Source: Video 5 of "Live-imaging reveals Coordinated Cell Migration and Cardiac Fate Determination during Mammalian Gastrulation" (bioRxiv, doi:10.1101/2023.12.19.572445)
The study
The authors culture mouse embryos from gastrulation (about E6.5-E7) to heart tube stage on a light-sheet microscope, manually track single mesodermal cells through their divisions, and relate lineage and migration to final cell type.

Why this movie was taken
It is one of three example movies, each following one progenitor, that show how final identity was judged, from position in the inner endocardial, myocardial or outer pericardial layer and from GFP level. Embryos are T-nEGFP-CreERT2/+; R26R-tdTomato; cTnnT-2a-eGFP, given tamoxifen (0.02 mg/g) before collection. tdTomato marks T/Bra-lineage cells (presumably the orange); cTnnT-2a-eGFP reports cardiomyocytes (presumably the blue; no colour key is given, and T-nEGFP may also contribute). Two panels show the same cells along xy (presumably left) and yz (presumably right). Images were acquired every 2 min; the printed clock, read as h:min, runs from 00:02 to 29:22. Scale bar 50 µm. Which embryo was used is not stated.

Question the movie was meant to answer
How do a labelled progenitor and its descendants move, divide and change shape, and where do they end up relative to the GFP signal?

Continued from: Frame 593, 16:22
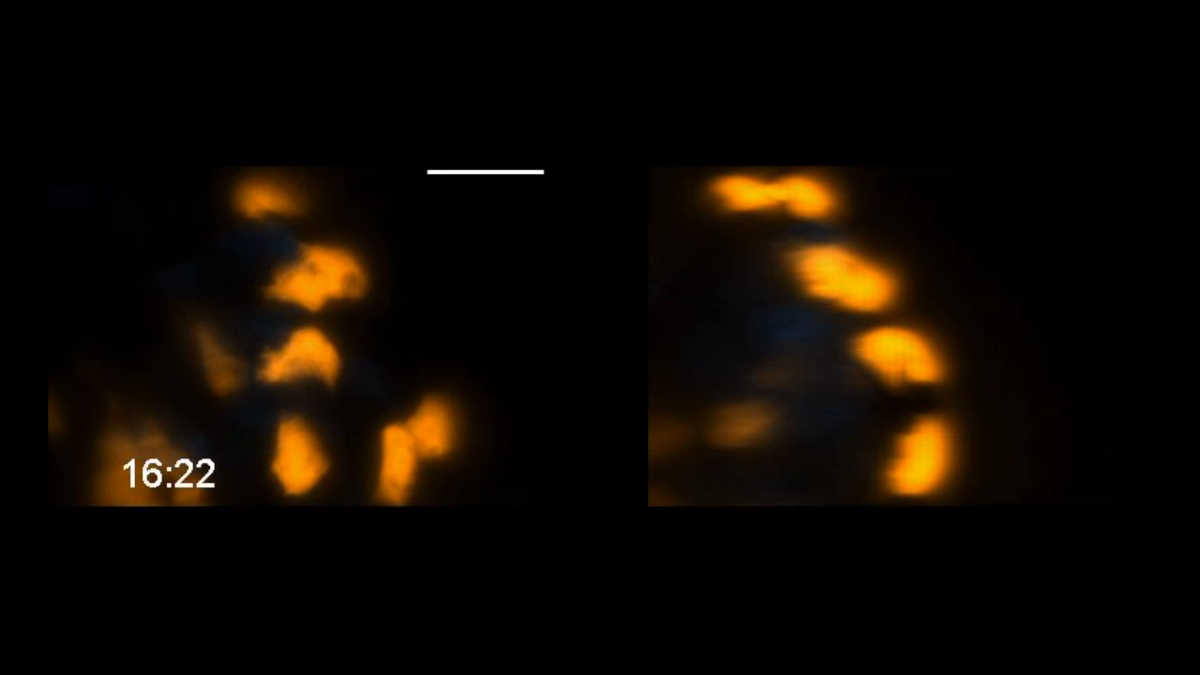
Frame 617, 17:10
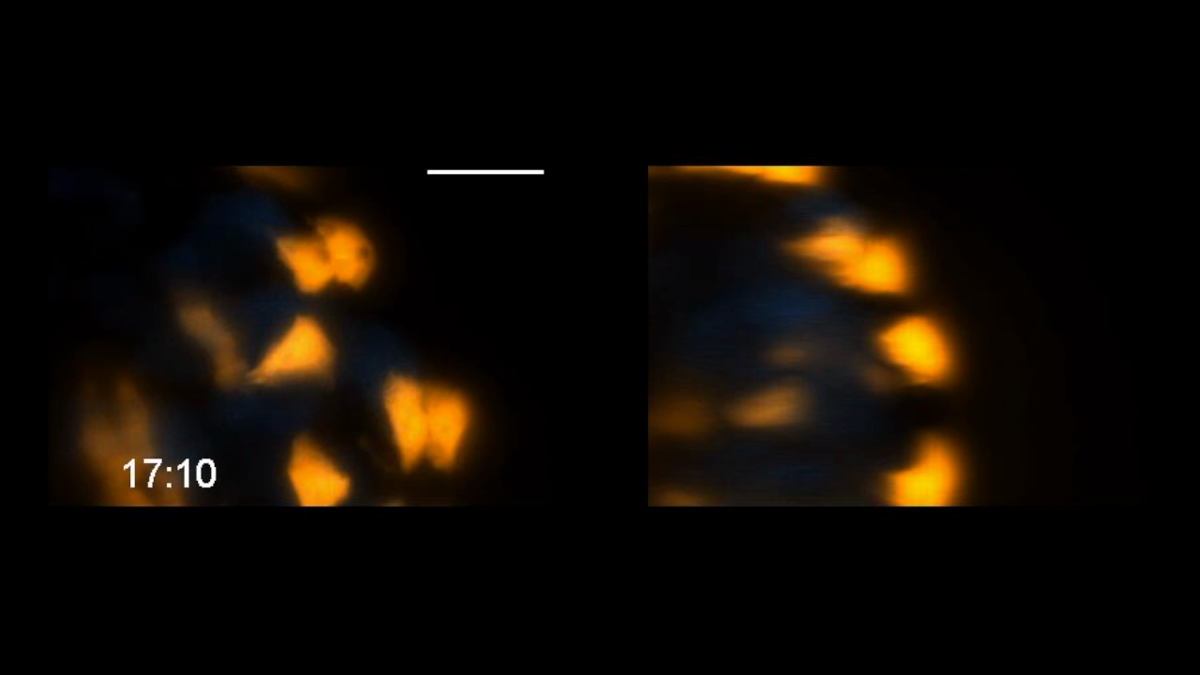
The four tracked cells keep exchanging positions rather than settling into an epithelial layer. In the other daughter's pair, one cell slides about 18 µm along its sister, which barely moves, so they shift from offset to side by side. It sends a process about 15 µm toward the faint GFP tissue by 16:54, then largely withdraws it by 17:10, as in a brief protrusive test. The first daughter's progeny separate further, to about 25 µm, as the lower cell moves away. These opposing movements argue against drift alone.

The upper sister's cup fills in and it becomes a wedge with a tail reaching toward a dim labelled neighbour, so the earlier wrapping was transient. The merged upper chain body shows two lobes again in both views. These are most likely the two neighbouring cells born at 10:58, which stayed side by side until about 15:40, so no new division is implied.

GFP strengthens beside the clone, as expected if cardiomyocytes are differentiating there, but the clone itself still shows none clearly.

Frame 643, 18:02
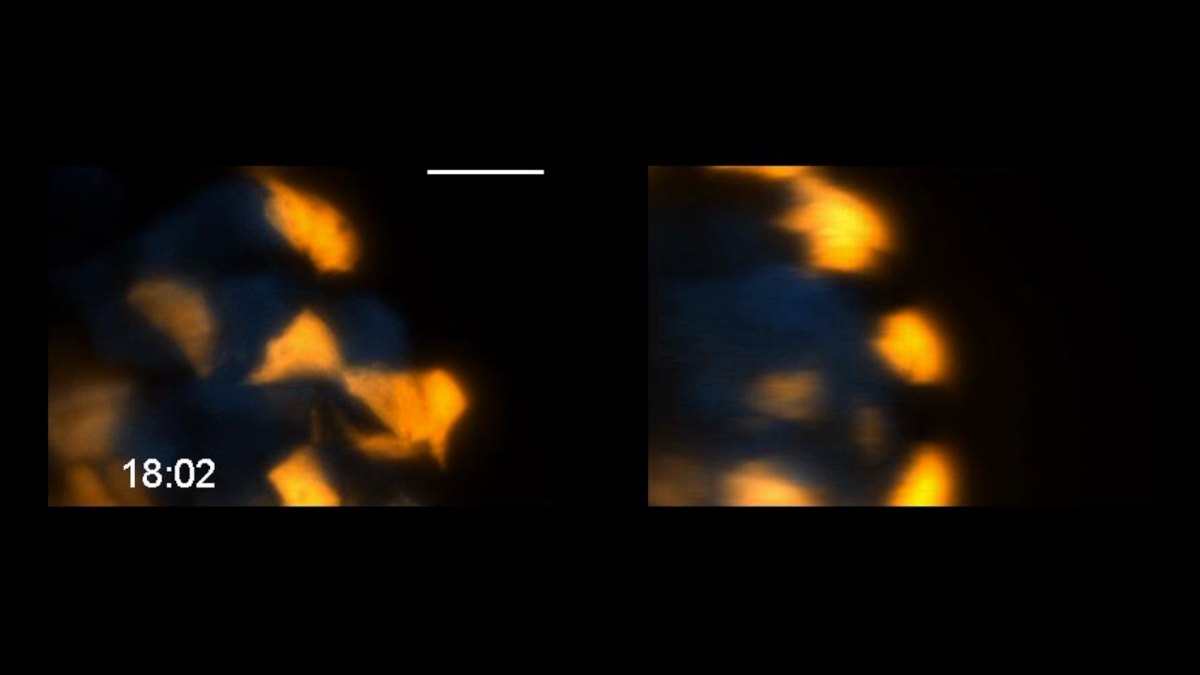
Two branches of the tracked clone reach toward each other again through protrusion rather than bulk migration. In the other daughter's pair, the inner cell sends a process from about 17:26 that lengthens by roughly 20 µm until, at 18:02, its tip meets or nearly meets the first daughter's wedge-shaped progeny. The outer sister hardly moves. A second, lower process now gives the inner cell a fan shape, although it may include an overlapping dim cell. Unlike the earlier withdrawn process, the first has persisted for over half an hour, perhaps stabilised by adhesion to neighbours.

The wedge's tail blunts as its dim neighbour moves about 15 µm away, so that contact was transient. The two upper chain cells press together again until their border is lost, as closely apposed cells can in one section.

GFP strengthens in unlabelled tissue, including a rounded domain about 30 µm wide between the wedge and the pair, with the new process along its margin. Cardiomyocyte differentiation therefore looks more likely there, while the clone stays at its border without clear GFP.

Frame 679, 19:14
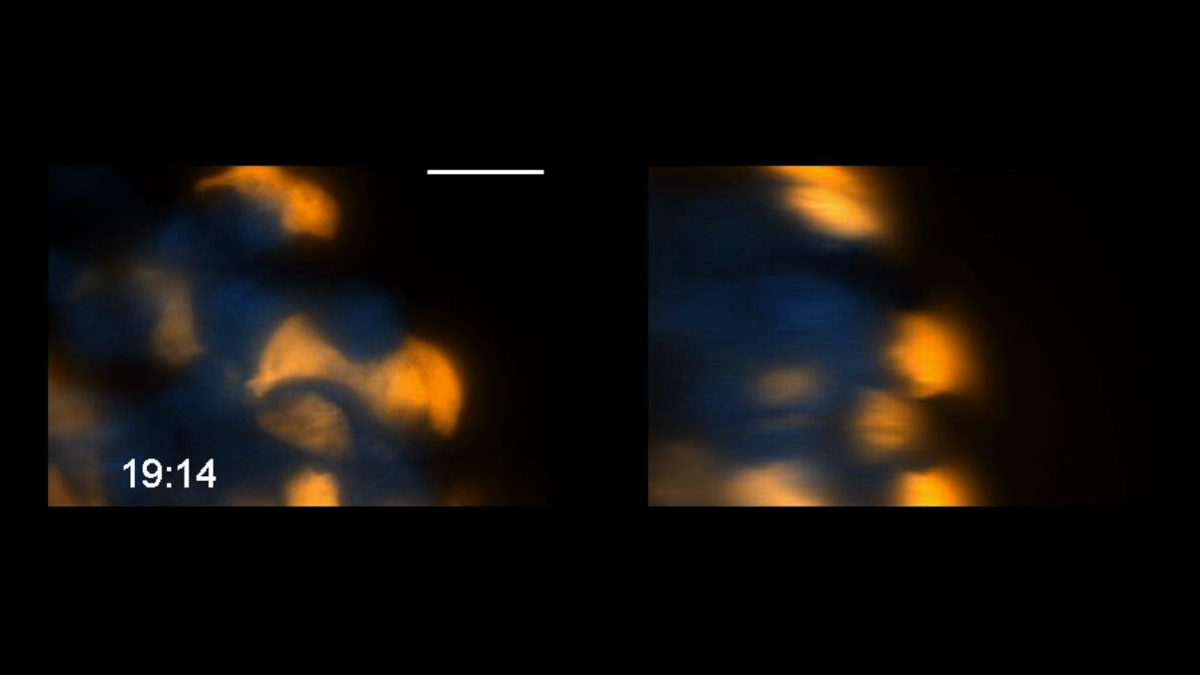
The two branches of the tracked clone now join into one continuous band moulded around GFP-positive tissue. The wedge and the inner cell of the pair broaden their contact until, from about 18:50, no gap is visible between them, strengthening the case for stabilising adhesion. Their outlines curve around a rounded GFP domain on one side and a thin GFP strip on the other. Two more labelled cells also thin into crescents against GFP domains, so these mesenchymal cells are probably being shaped by packing among early cardiomyocytes.

The lower process described at 18:02 was more likely a separate, dimmer cell: it parts from the pair by 18:26–18:38, while the pair keeps both lobes, and a body grows in yz. It stretches, then shortens into an oval about 40 µm long by 19:14. It probably moved in from another depth, and its kinship is unknown.

tdTomato dims in most cells together around 18:50, so imaging is likelier than reporter loss. The clone's paler band may overlap neighbouring GFP; its own expression remains unproven.

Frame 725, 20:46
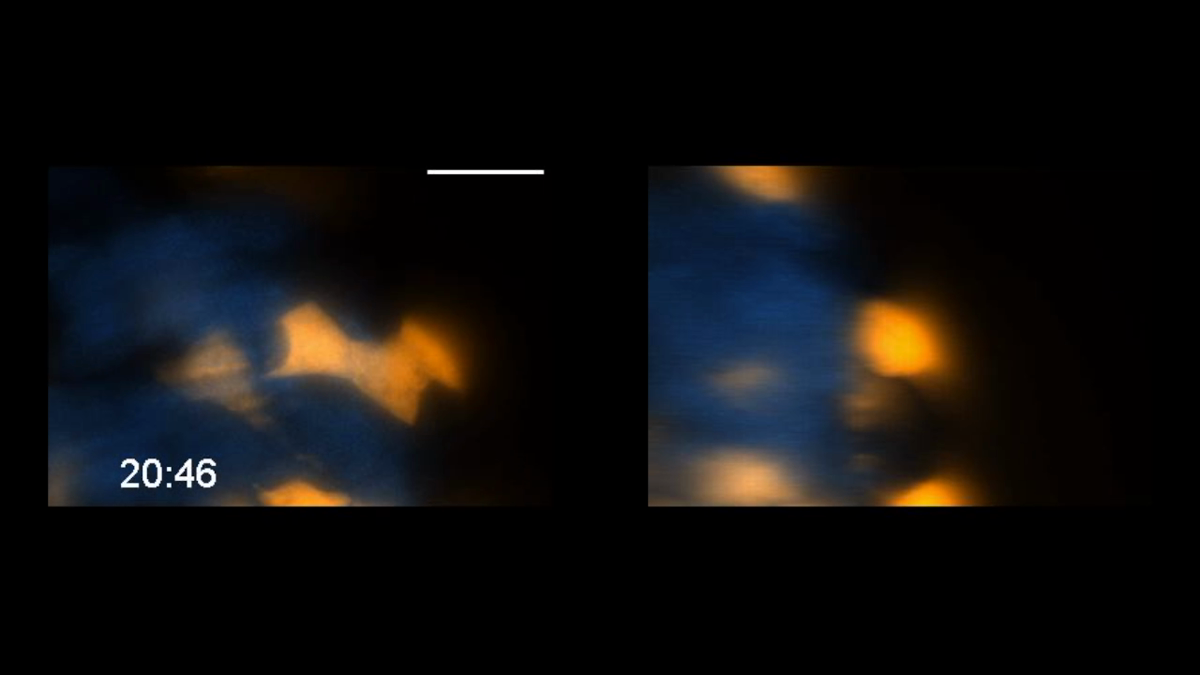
The dim labelled cell beside the tracked band migrates through the differentiating tissue while the clone holds its place. The oval narrows from 19:42 and by 20:14 is a thin, oblique strand. By 20:30 most of its body lies beyond the wedge, with a tail pointing back toward its former position. It moves roughly 40 µm, fastest after 19:58. This sequence fits a mesenchymal cell squeezing between neighbours and pulling its body forward, although two cells at different depths could give a similar picture. Its yz profile also narrows and fades.

The clone's branches stay joined for the full 90 minutes, further supporting stable adhesion. The wedge becomes blunter and concave-sided, and the inner cell of the pair grows an angular corner, so the band probably remains under traction or packing forces. No division is evident.

GFP becomes more continuous inside the clone in yz, but the rounded domain beside the band fades, probably by moving out of plane. The clone remains at the border without clear GFP, its fate unresolved.

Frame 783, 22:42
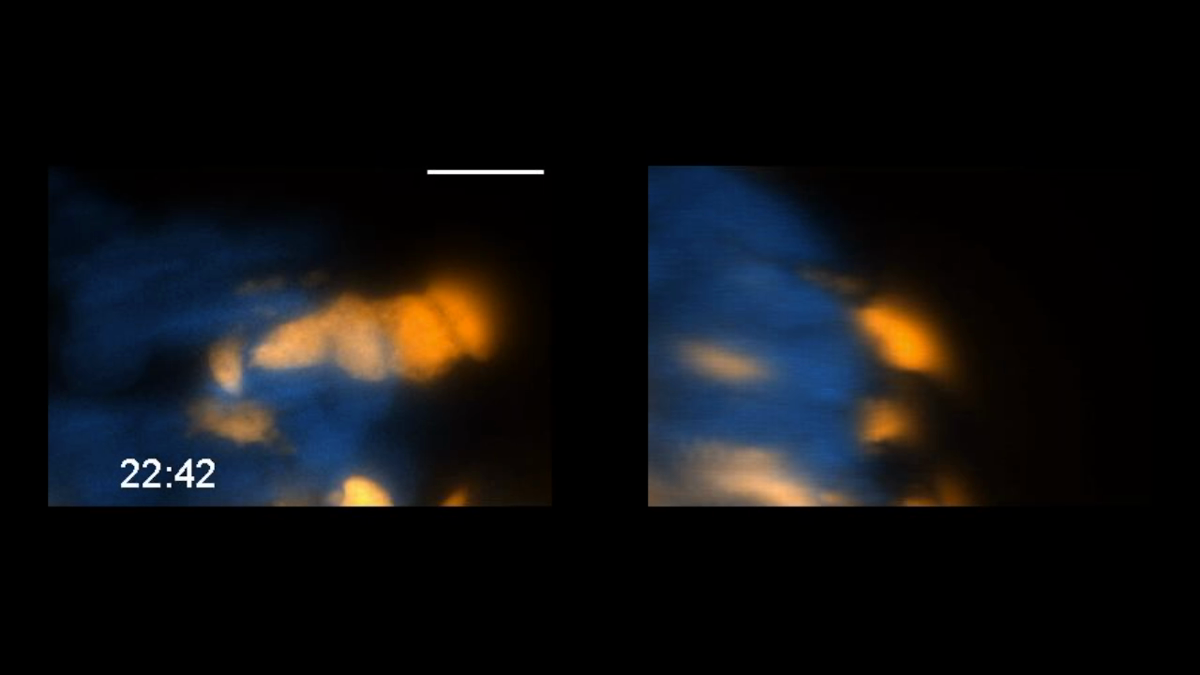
The tracked clone enters a third round of division and packs into a tighter, more epithelial-like row. The wedge draws in its concave sides and brightens to 20:58, and at 21:02 a smooth oval about 25 µm long lies beside a second body. The split falls within 4 minutes, so division is likely, about 7.7 hours after the wedge's birth. The oval is angular by 21:26 and abuts its presumed sister again by 21:42. By 22:06 narrow seams delimit four neighbouring cells, which fits the two new sisters plus the older pair and suggests closer lateral contact, not fusion.

In yz, which cuts the inner cells, the bright outer profile changes from round to oblique and lies along the GFP-positive tissue's margin, perhaps spreading on its surface. The two inner cells look paler than the outer pair, so they may be starting GFP expression, but overlap with neighbouring cardiomyocytes is equally possible.

The dim migrating cell is compact at 21:54 and two rounded bodies at 21:58, most simply a division; the upper body settles near the row's inner end. The wedge's sister probably remains at the field's edge, rounding about 21:38 and then stretching, but it is too cropped to show whether it divides. GFP is clearer beneath the row, supporting continued cardiomyocyte differentiation there.

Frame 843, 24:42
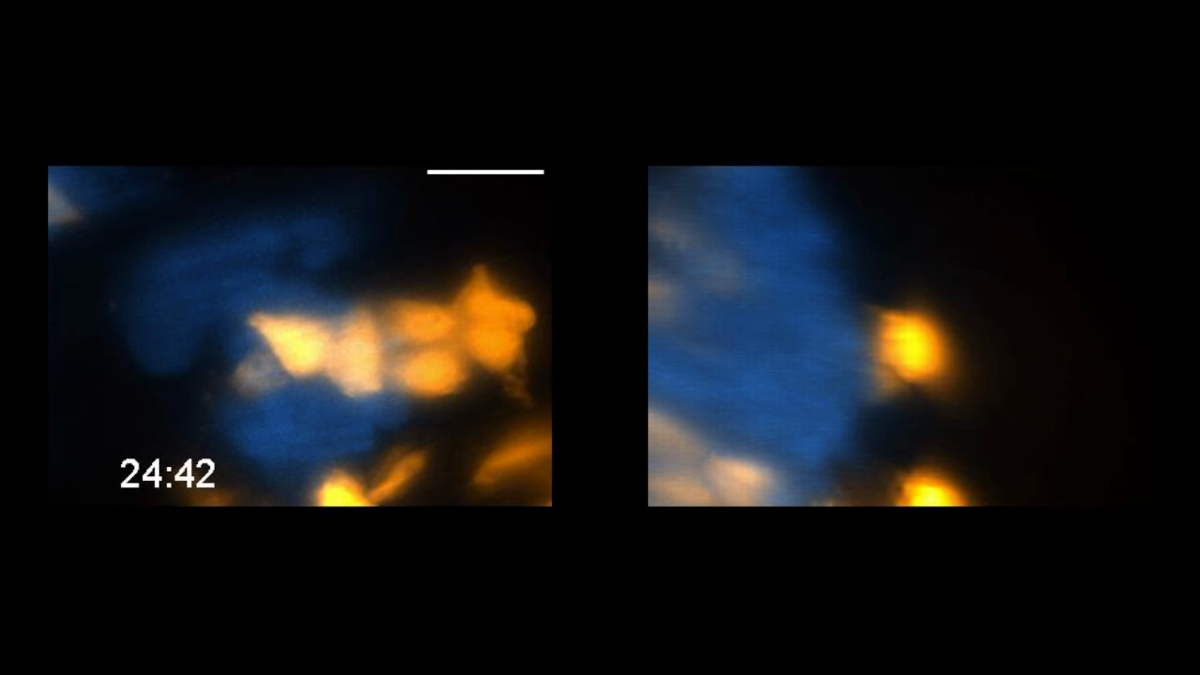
The outer pair in the tracked row probably divides, one cell after the other, expanding the clone while its position relative to the myocardium becomes clearer. The outermost cell is a single oblique body at 22:46 and gives way to a rounded upper body and a separate crescent at 22:50. Its rounded sister stays whole until 23:02 and is two compact ovals at 23:06. From 23:42 two stacked ovals lie beside two angular cells. Overlapping cells are not fully excluded for the outermost one. If these are the cells born near 13:42, cycles of about 9.1 and 9.4 hours match earlier rounds, and the sisters again divide close together, about 15 minutes apart.

These outer cells project beyond the GFP-positive tissue without clear GFP, favouring an outer, possibly pericardial, position. The two inner cells abut cardiomyocytes; one stays pale, but overlap could explain this. The upper daughter of the dim migrating cell comes to lie against the row's inner end from about 23:30. In yz the inner part of the clone rounds up, weakening the earlier idea of surface spreading. A fine process extends outward from about 24:18, so protrusive activity persists.

The GFP tissue separates into a curved band and a rounded domain, perhaps through myocardial folding, although a changing optical plane could contribute.

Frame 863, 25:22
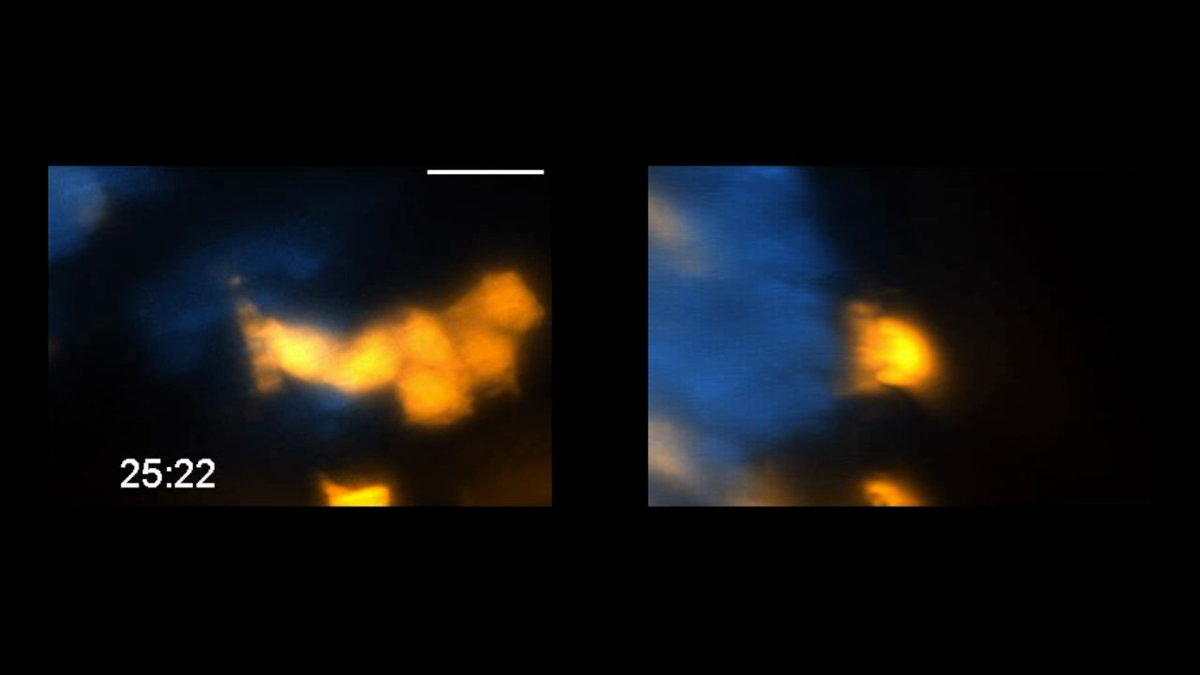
The tracked clone packs more tightly while a dim neighbour spreads along the myocardial side. Seams now delimit six cells: two inner, two stacked and two outermost. This supports the inferred divisions, since two inner daughters of the wedge plus four descendants of the other pair would make six.

The formerly pale inner cell turns as bright and saturated as its neighbours as GFP fades from the xy section. GFP stays strong in yz, so the section has probably left the myocardium rather than the reporter shutting off. The paleness was therefore more likely overlap with cardiomyocytes than GFP expression in that cell.

The dim labelled cell beside the inner end has its own outline at 24:54 and from about 25:02 stretches into a strand reaching about 20 µm past the row. In yz the same dim material broadens between the bright clone and the GFP surface, consistent with adhesive spreading of this neighbour. The outermost cell's fine process largely disappears, while the lower stacked cell develops a frayed edge, so protrusive activity continues. A non-myocardial fate looks likelier, but which surface the clone occupies remains uncertain.

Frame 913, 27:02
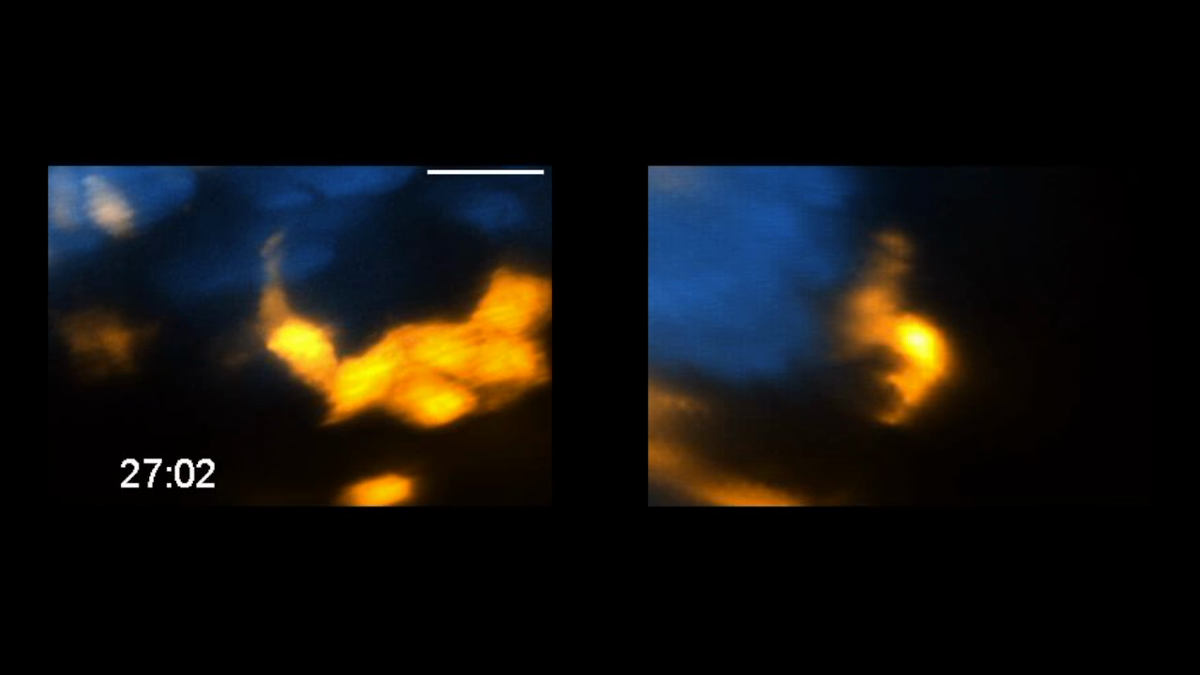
The tracked cells remodel from a compact row into elongated cells that border the myocardium but stay outside it. The dim neighbour at the row's inner end is drawn out on both sides into fine strands at 25:38–25:58. These shorten to a stub by 26:30, then a new process grows about 35 µm along the GFP-positive tissue by 27:02. It rises where the dim cell meets the innermost tracked cell and stays as faint as the dim cell, so it is probably the neighbour's, although a protrusion of the tracked cell is not excluded. A separate needle-like process about 20–25 µm long lies along the innermost cell at 26:02–26:18 and is reduced to a fragment by 26:26. That cell's junction with the next narrows to a point, perhaps under traction, and the outer cells stretch along the row. No division is evident.

In yz, which cuts the inner cells, the profile changes from a dome to a crescent with its hollow side facing the myocardium. Dim material on that side makes it hard to say how far the clone itself touches the GFP tissue.

Another labelled cell, embedded in GFP tissue from about 25:58, looks pale, as expected if it co-expresses both reporters. The clone does not: GFP over its inner cells falls away with the surrounding section. The bright cell at the field's edge, possibly the wedge's sister, likewise shows no GFP by 27:02. A non-myocardial fate is further favoured, though endocardial or pericardial remains open.

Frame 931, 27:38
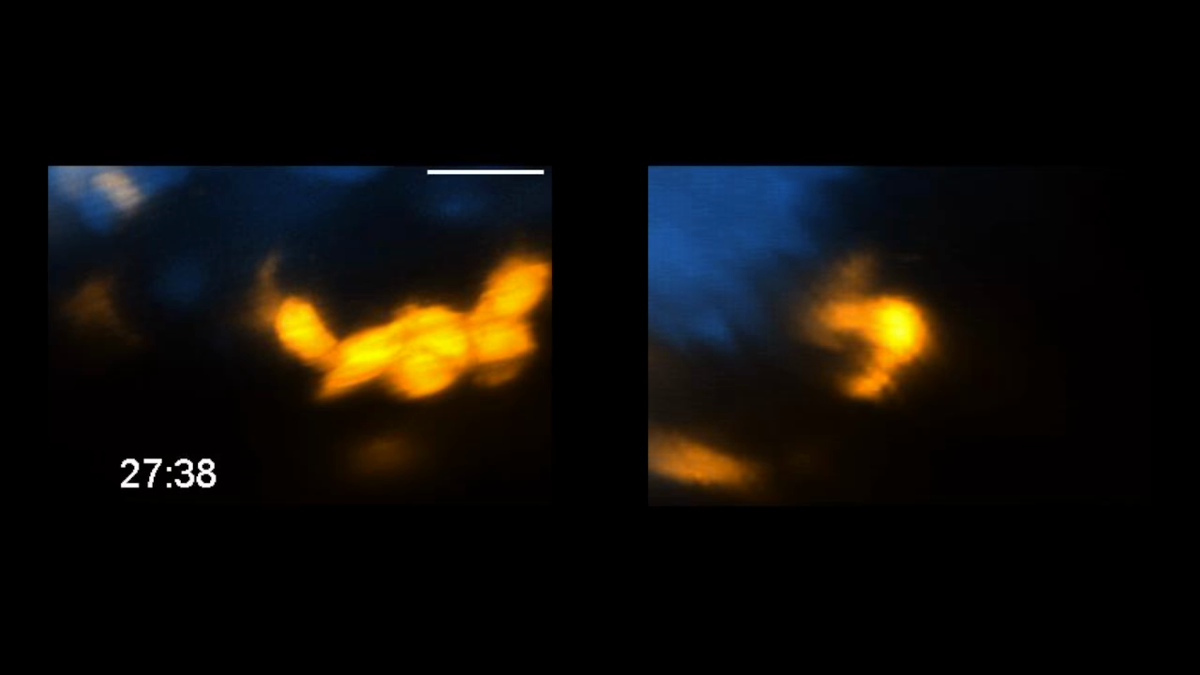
The long process at the row's inner end is withdrawn, so this extension along the myocardium proves as transient as the earlier ones. It shortens from about 35 to 20 µm and dims from 27:10 onward in both views. Its broad, faint base lies beside the bright, smooth outline of the innermost tracked cell, which fits retraction by the dim neighbour rather than by the clone, though some of it may have left the sections.

The rest of the row stays connected but repacks: the two stacked cells press into a domed cluster while the upper outermost cell becomes a more distinct oval. Their seam remains partly visible and no division is evident. The innermost cell keeps its narrow junction with its neighbour, suggesting adhesion that tolerates shape change.

In yz the clone and the myocardial edge shift the same way by roughly 10 µm, which points to tissue movement more than cell migration. From about 27:02 the edges of both also look stepped, as if the tissue moved while each stack was being acquired. GFP and a separate labelled cell fade in xy, probably as the tissue shifts through the section. The clone still lacks GFP, so a non-myocardial fate remains favoured.

